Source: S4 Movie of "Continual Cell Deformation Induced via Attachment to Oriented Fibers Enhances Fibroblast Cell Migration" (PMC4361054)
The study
The authors culture adult human dermal fibroblasts on flat spun-cast PMMA films or on parallel electrospun PMMA fibers about 8 µm in diameter, and compare migration speed, cell and nuclear shape, focal adhesions and myosin IIA over several days.

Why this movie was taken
It is one of four movies (fibers or flat film, day 1 or day 4) used to compare how cells move. This one shows living cells on the flat film at day 4; no fibers are present. The films were coated with fibronectin. It is a single greyscale panel with no labels, clock or scale bar. It looks like fluorescence; the migration assay stained cell membranes with the dye DiD, but the caption does not name the dye or say whether the cells came out of an agarose droplet or were plated directly. The methods describe a 10x objective and one image every 15 min for 60 min (5 images), which matches the roughly 5 distinct frames here; each is repeated many times in the file.

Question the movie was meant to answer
How do fibroblasts on a flat surface change shape and position at day 4?

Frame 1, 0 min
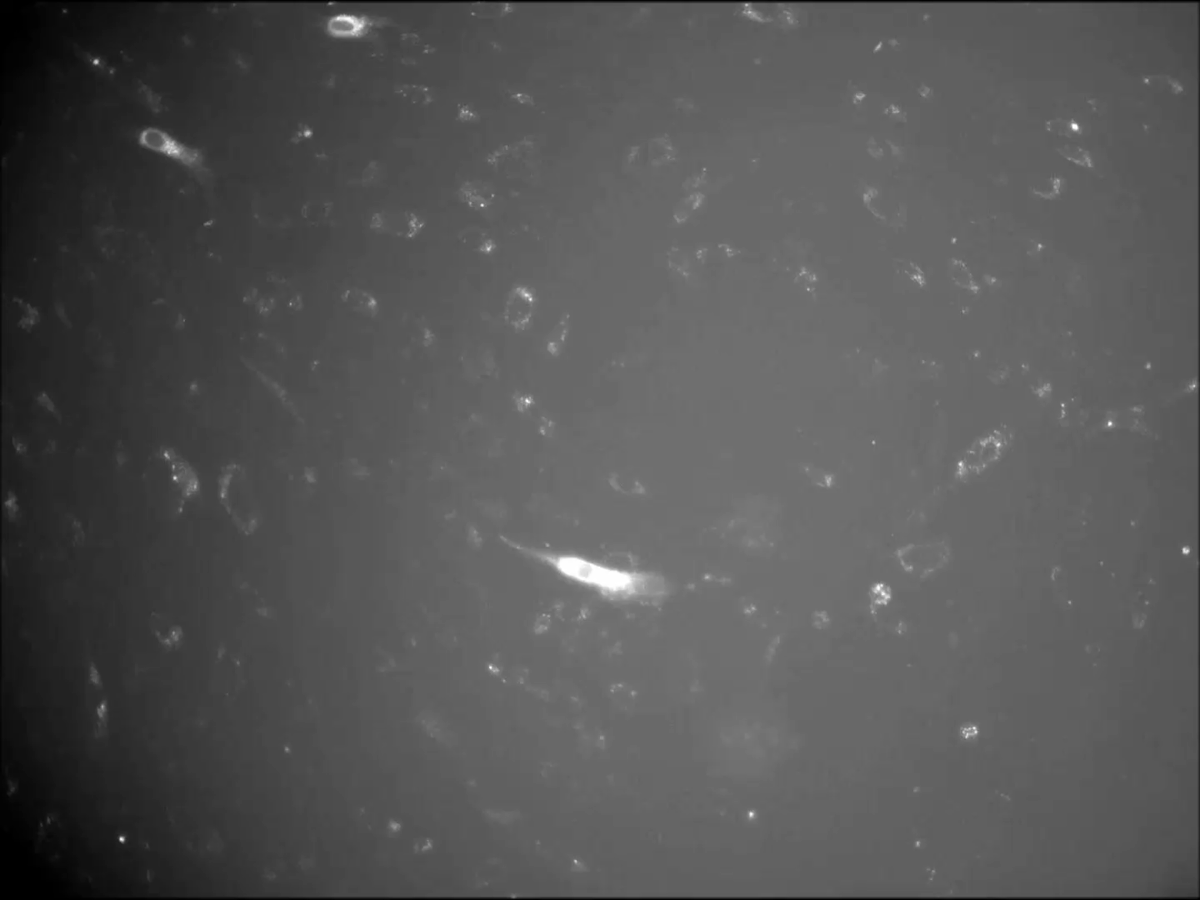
Adult dermal fibroblasts crawl over a fibronectin-coated flat film by gripping it through integrins. In fibroblasts generally, actin polymerisation pushes a broad lamella forward, new focal adhesions anchor it, and myosin IIA contracts the cell body and pulls the rear free. A flat film offers no fiber to set direction, so each cell must choose and keep its own front; the movie tests how far cells shift and reshape in about an hour at day 4.

The culture is now well populated with attached cells that point in various directions. Most appear only as grainy partial rings around an unlabelled nucleus. If the dye is DiD, these grains are probably membrane taken up into endosomes and lysosomes over days and diluted by division, so the outer edges of these cells are largely invisible and their motion must be read from the perinuclear region.

One cell, beside several dim neighbours, retains far more label and reveals its whole shape: a spindle with a dark nucleus, a long tapered process at one end and a broad, thin, faint sheet at the other. That asymmetry suggests a polarised fibroblast with a trailing tail and a leading lamella, but one frame cannot show which way it moves, or whether it moves at all.

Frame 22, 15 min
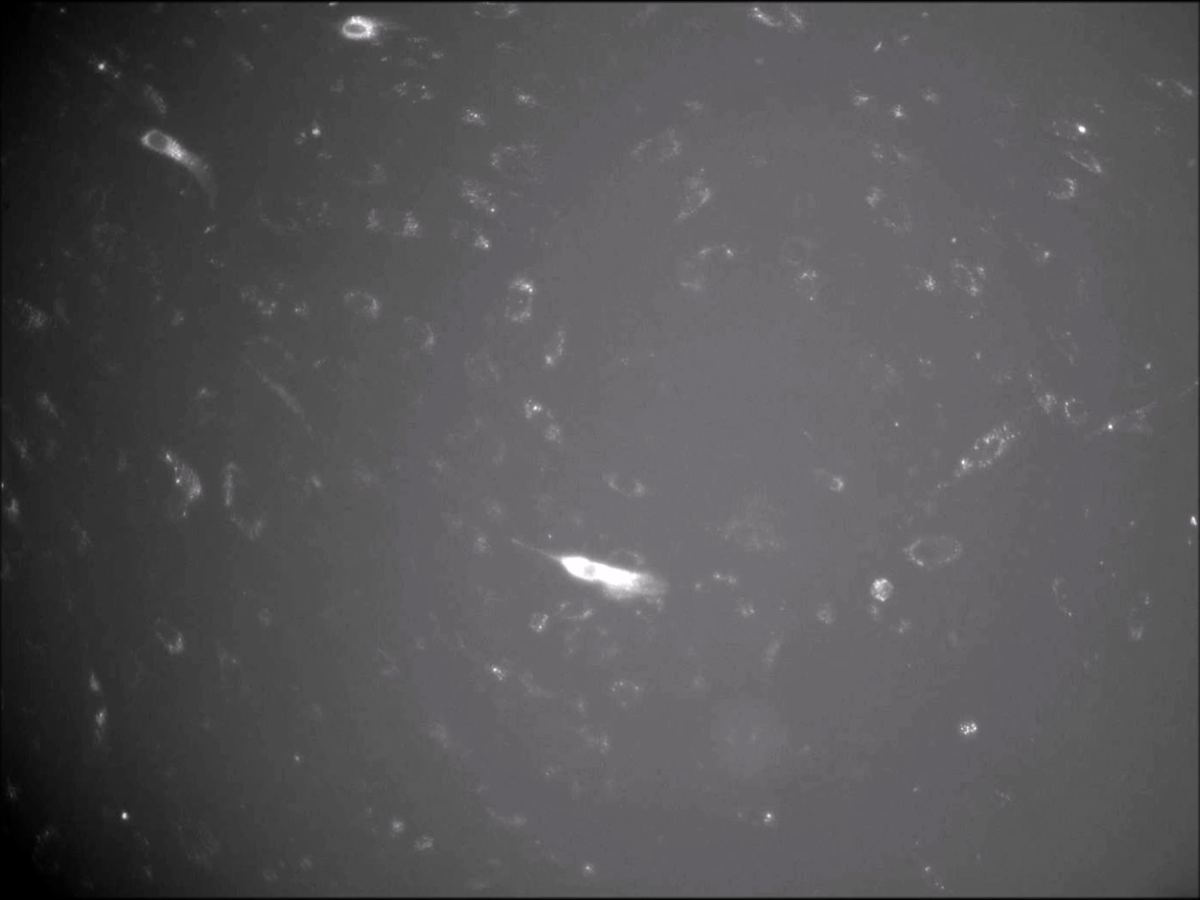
The brightly labelled fibroblast is drawing in its rear: its tapered process has become thinner and its tip lies closer to the nucleus, while the nucleus has shifted slightly toward the broad sheet. This supports the earlier guess that the process is a tail. Myosin IIA contraction with release of rear adhesions could produce it, though neither is labelled here. The sheet changes outline, suggesting local protrusion and withdrawal, but its far edge gains no clear ground. So the cell has shortened by about a tenth rather than made a full step forward.

A second well-labelled fibroblast, near the field edge, does advance. Its dark nucleus and surrounding membrane move together toward its tapered end, by roughly a third of a nuclear length more than most other cells, so this is probably real crawling led by that taper.

The dim neighbours stay attached and mostly keep their arrangement. Their perinuclear grains regroup, as trafficking vesicles would, though a focus change could contribute. Many nuclear regions shift slightly the same way, so stage drift or shared travel may explain part of this. A third well-labelled cell has a curved process whose broad, faint end becomes narrower and stronger in label; its nucleus and process tip shift together, so the cell is reshaping this process without lengthening it.

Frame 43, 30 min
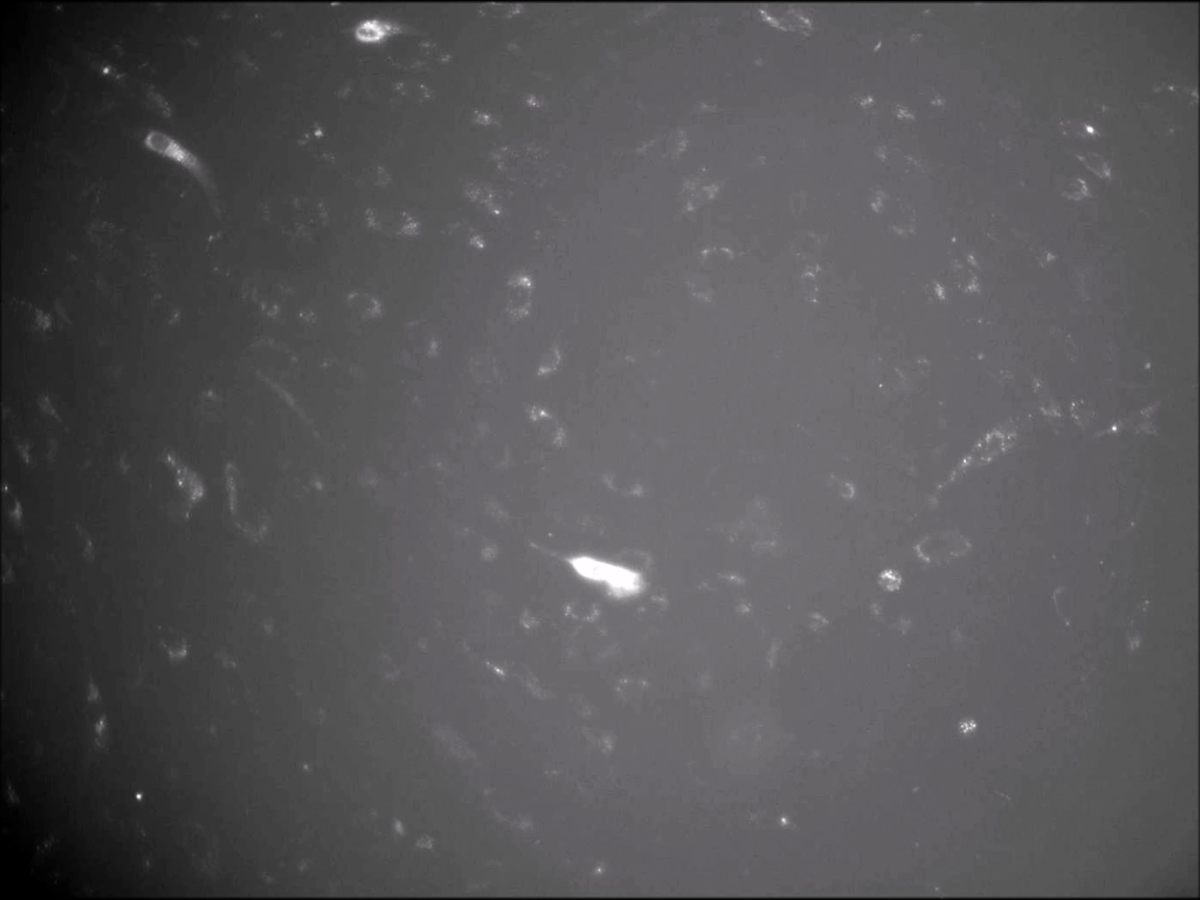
The brightly labelled fibroblast is now contracting from both ends. Its tail tip draws in further while, at the opposite end, the broad faint sheet seen at 15 min has largely gone, leaving a short, blunt body. The two ends move in opposite directions, and nearby cells shift far less than the tail does, so drift does not explain this. Folding the same membrane into a thicker cell would also account for the more uniform signal, which nearly hides the nucleus, although defocus and a saturated signal could add to it. Probably protrusion has lost adhesion at the front while actomyosin tension persists. Contact with the dim neighbour alongside, early rounding before division or light stress could each be the trigger. The earlier reading of the sheet as a stable leading lamella is weakened.

Other fibroblasts do not follow this contraction. The second well-labelled cell takes another step of similar size in the same direction, and grains now fill the base of its forward process, as if membrane vesicles travel with the advancing cell. The curved process persists with little nuclear movement, while an elongated granular cell now has label farther along one end, suggesting extension or vesicle transport. Each cell is remodelling on its own schedule.

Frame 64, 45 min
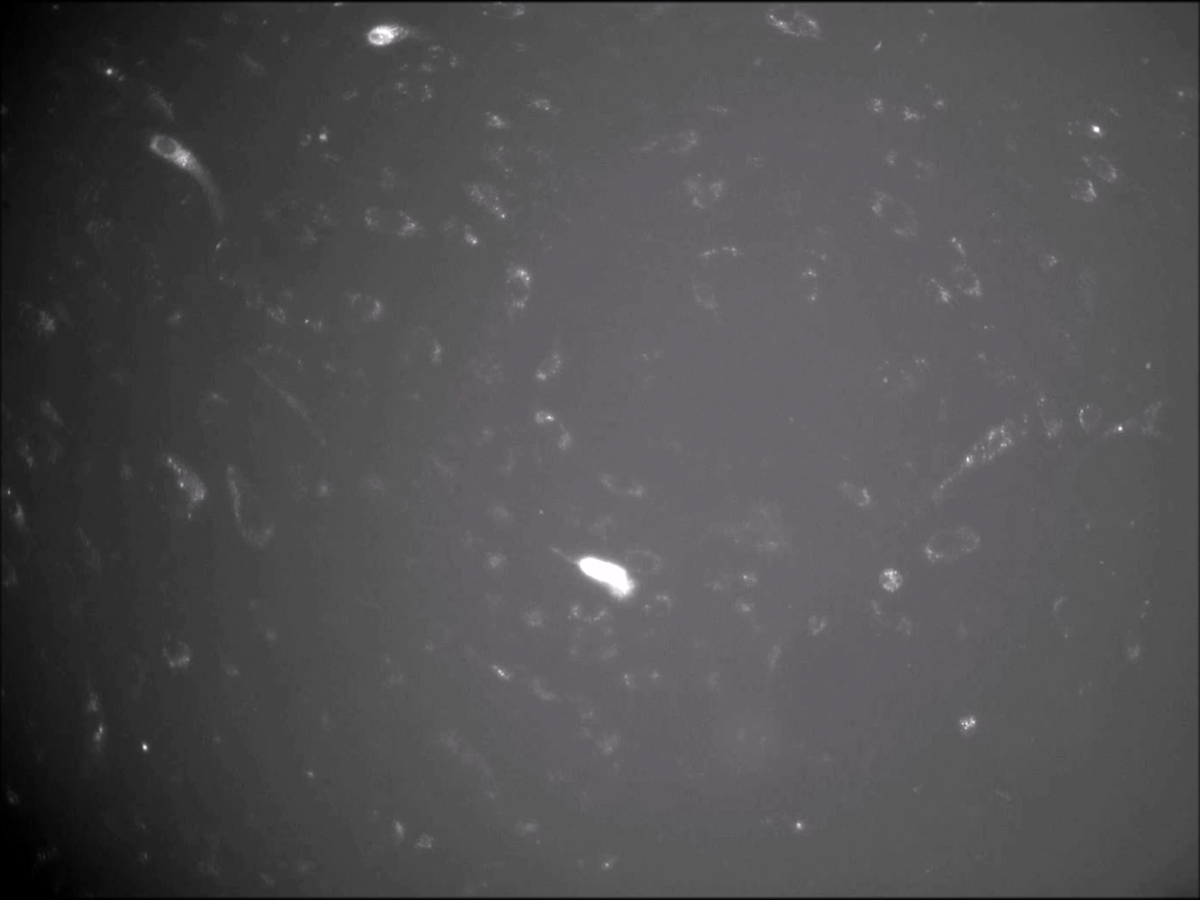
The brightly labelled fibroblast keeps contracting toward its middle. Measured against attached neighbours, which share a small common shift, its tail tip draws in again while the blunt opposite end also gives ground. The body becomes shorter and smoother, and its centre makes no advance, slipping slightly back relative to those neighbours. So the retraction at 30 min was not a brief dip between protrusions: probably actomyosin tension still exceeds adhesion at both ends. A thin tail remains, possibly held by a lingering rear adhesion or left as a retraction fiber. With the cell still elongated, mitotic rounding is not established, and contact inhibition or light stress remains possible. Rounding need not mean division: in other work, partial loss of substrate adhesion is enough to make interphase cells contract and round through actomyosin (PMC10165398).

Most dim neighbours keep their perinuclear rings and move only a small fraction of a nuclear length in this interval, but their small steps tend to repeat the direction of the interval before, as slowly crawling cells would. The second well-labelled fibroblast again moves farther than they do, along the same heading, with its body now narrower behind the forward taper. The curved process keeps its reach while its label strengthens, and the granular cell keeps its elongated shape. Strong contraction therefore remains the exception here.

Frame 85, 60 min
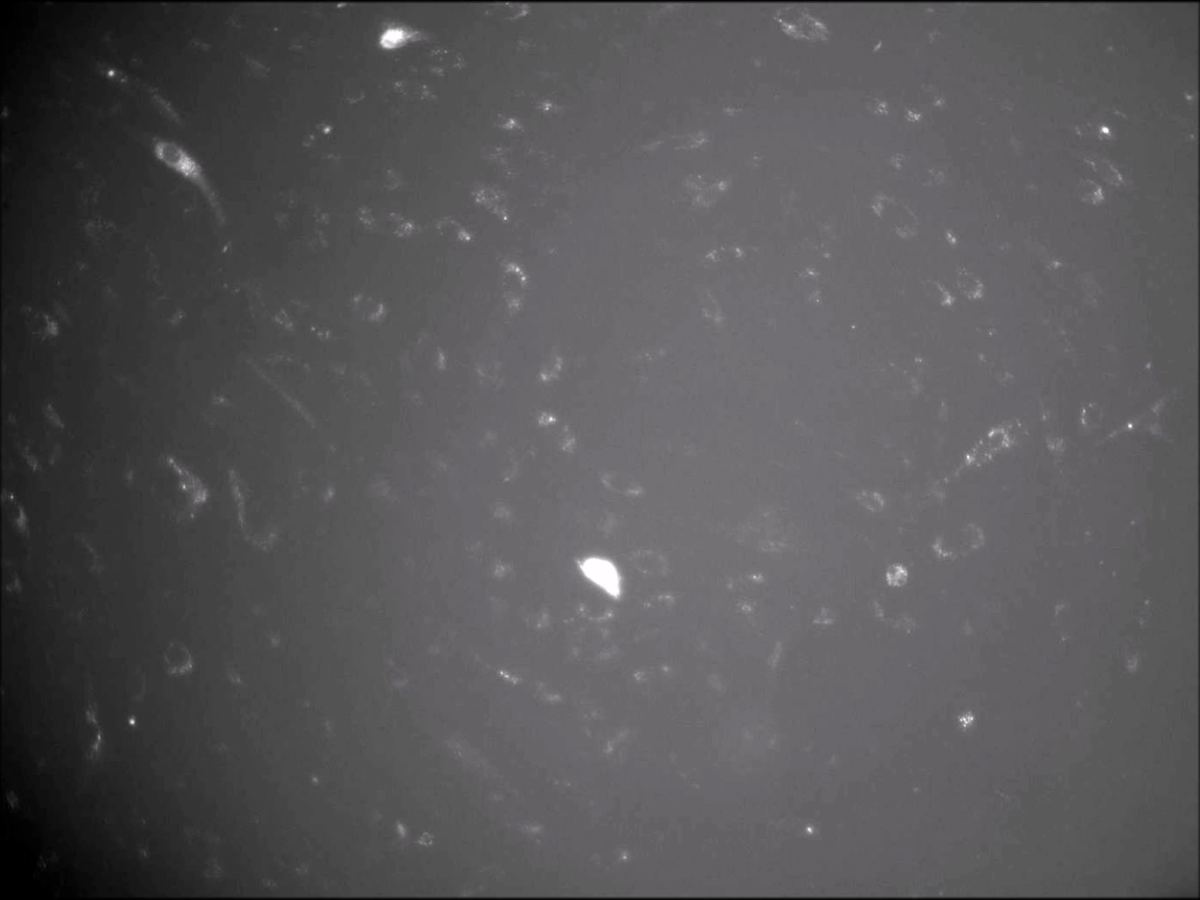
The brightly labelled fibroblast completes the withdrawal of its visible tail. Its tip has come in to the body, leaving only a short point, so the rear hold suggested at 45 min has probably released. The opposite end also retreats, opening space from the dim neighbour although the attached cells share a small common shift the other way. The cell's centre therefore shifts slightly back toward its former tail: this is loss of spread area, not a forward step. The remaining body is a compact wedge with one straight side between two pointed corners, a shape that would fit tension pulling against a few last adhesions. It has not become a sphere, so mitosis remains unproven, as does light damage.

A second well-labelled fibroblast near the field edge continues its advance behind a short forward process. Its nucleus is now hidden under bright label, but its outline has hardly changed in size since 45 min, so this may be membrane gathering over the nucleus or a change of focus. Since the start it has gained about one nuclear length on most other cells. The curved-process cell moves little beyond the common shift; its process is now narrow, strongly labelled and grainy. Most dim neighbours take another small step while their perinuclear grains regroup. Over this hour fibroblasts on the flat film differ widely: one contracts, some reshape nearly in place, and others crawl slowly along fairly steady headings.

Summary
Dermal fibroblasts move on a flat fibronectin-coated film by balancing actin-driven protrusion and integrin adhesion against actomyosin contraction. None of these molecules is labelled here, so that mechanism comes from other work. The brightest fibroblast starts at 0 min as a spindle with a tail and a thin sheet. Its tail draws in from 15 min, its sheet collapses by 30 min, and by 60 min it is a compact wedge about one third of its original length, with no forward step.

Other cells behave differently. The second well-labelled fibroblast near the edge advances in small, regular steps behind its tapered end, gaining about one nuclear length on most other cells. The curved-process fibroblast keeps nearly the same distance from nucleus to process tip, but the process changes from broad and faint to narrow and strongly labelled. Among the dim cells, perinuclear regions typically shift by somewhat less than half the length of a perinuclear ring beyond the common shift, and the fastest by most of a ring length or more. Each tends to repeat its direction from one interval to the next, and neighbours differ, so shared drift alone cannot explain them.

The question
The movie answers this partly. Shape change is clear: one fibroblast shortens from both ends (0 to 60 min, with sheet loss clearest between 15 and 30 min), and another narrows its process without lengthening it (0 versus 60 min). Position change is modest and uneven: a few cells stay put, most creep, and some advance by about a nuclear length. Headings vary across the field, with weak similarity between nearby cells. Reshaping and travel are only loosely coupled: the cell that reshapes most goes nowhere, while one that advances steadily changes shape only moderately. Paths are nearly straight over this hour, but five time points are too few to give long-term persistence. Absolute speed is uncertain because there is no scale bar, most cell edges are invisible, and stage drift cannot be cleanly separated from shared travel. The movie alone cannot show how day 4 differs from day 1, or film from fibers.

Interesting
1. The brightest fibroblast contracts as the dim neighbour touching or overlapping its flank at 0 min becomes separated, and that neighbour seems to move away beyond the common shift. This could be contact inhibition of locomotion. Confidence is low: the visible contact is along the side rather than squarely at the front, rounding for division would start similarly, and partial loss of adhesion alone can make interphase cells round (PMC10165398). Film faster and longer with actin and chromatin markers, comparing touching and isolated cells.

2. The two brightest fibroblasts both become more compact over the hour, one drastically and one slightly, while the dimmer curved-process cell keeps its reach. Heavy dye load might sensitise cells to light. Confidence is low with so few cells, and one of the two also advances. Vary dye and exposure, and include unlabelled cells in phase contrast.

3. The curved process narrows and gains label while its reach from the nucleus stays almost constant. A broad protrusion may be consolidating into a tail or a stable arm held by its tip adhesion, with membrane vesicles moving in. I am fairly sure of the narrowing, but unsure of its cause, and focus could affect the label. Track paxillin, membrane and the nucleus for several hours, with and without myosin II inhibition.

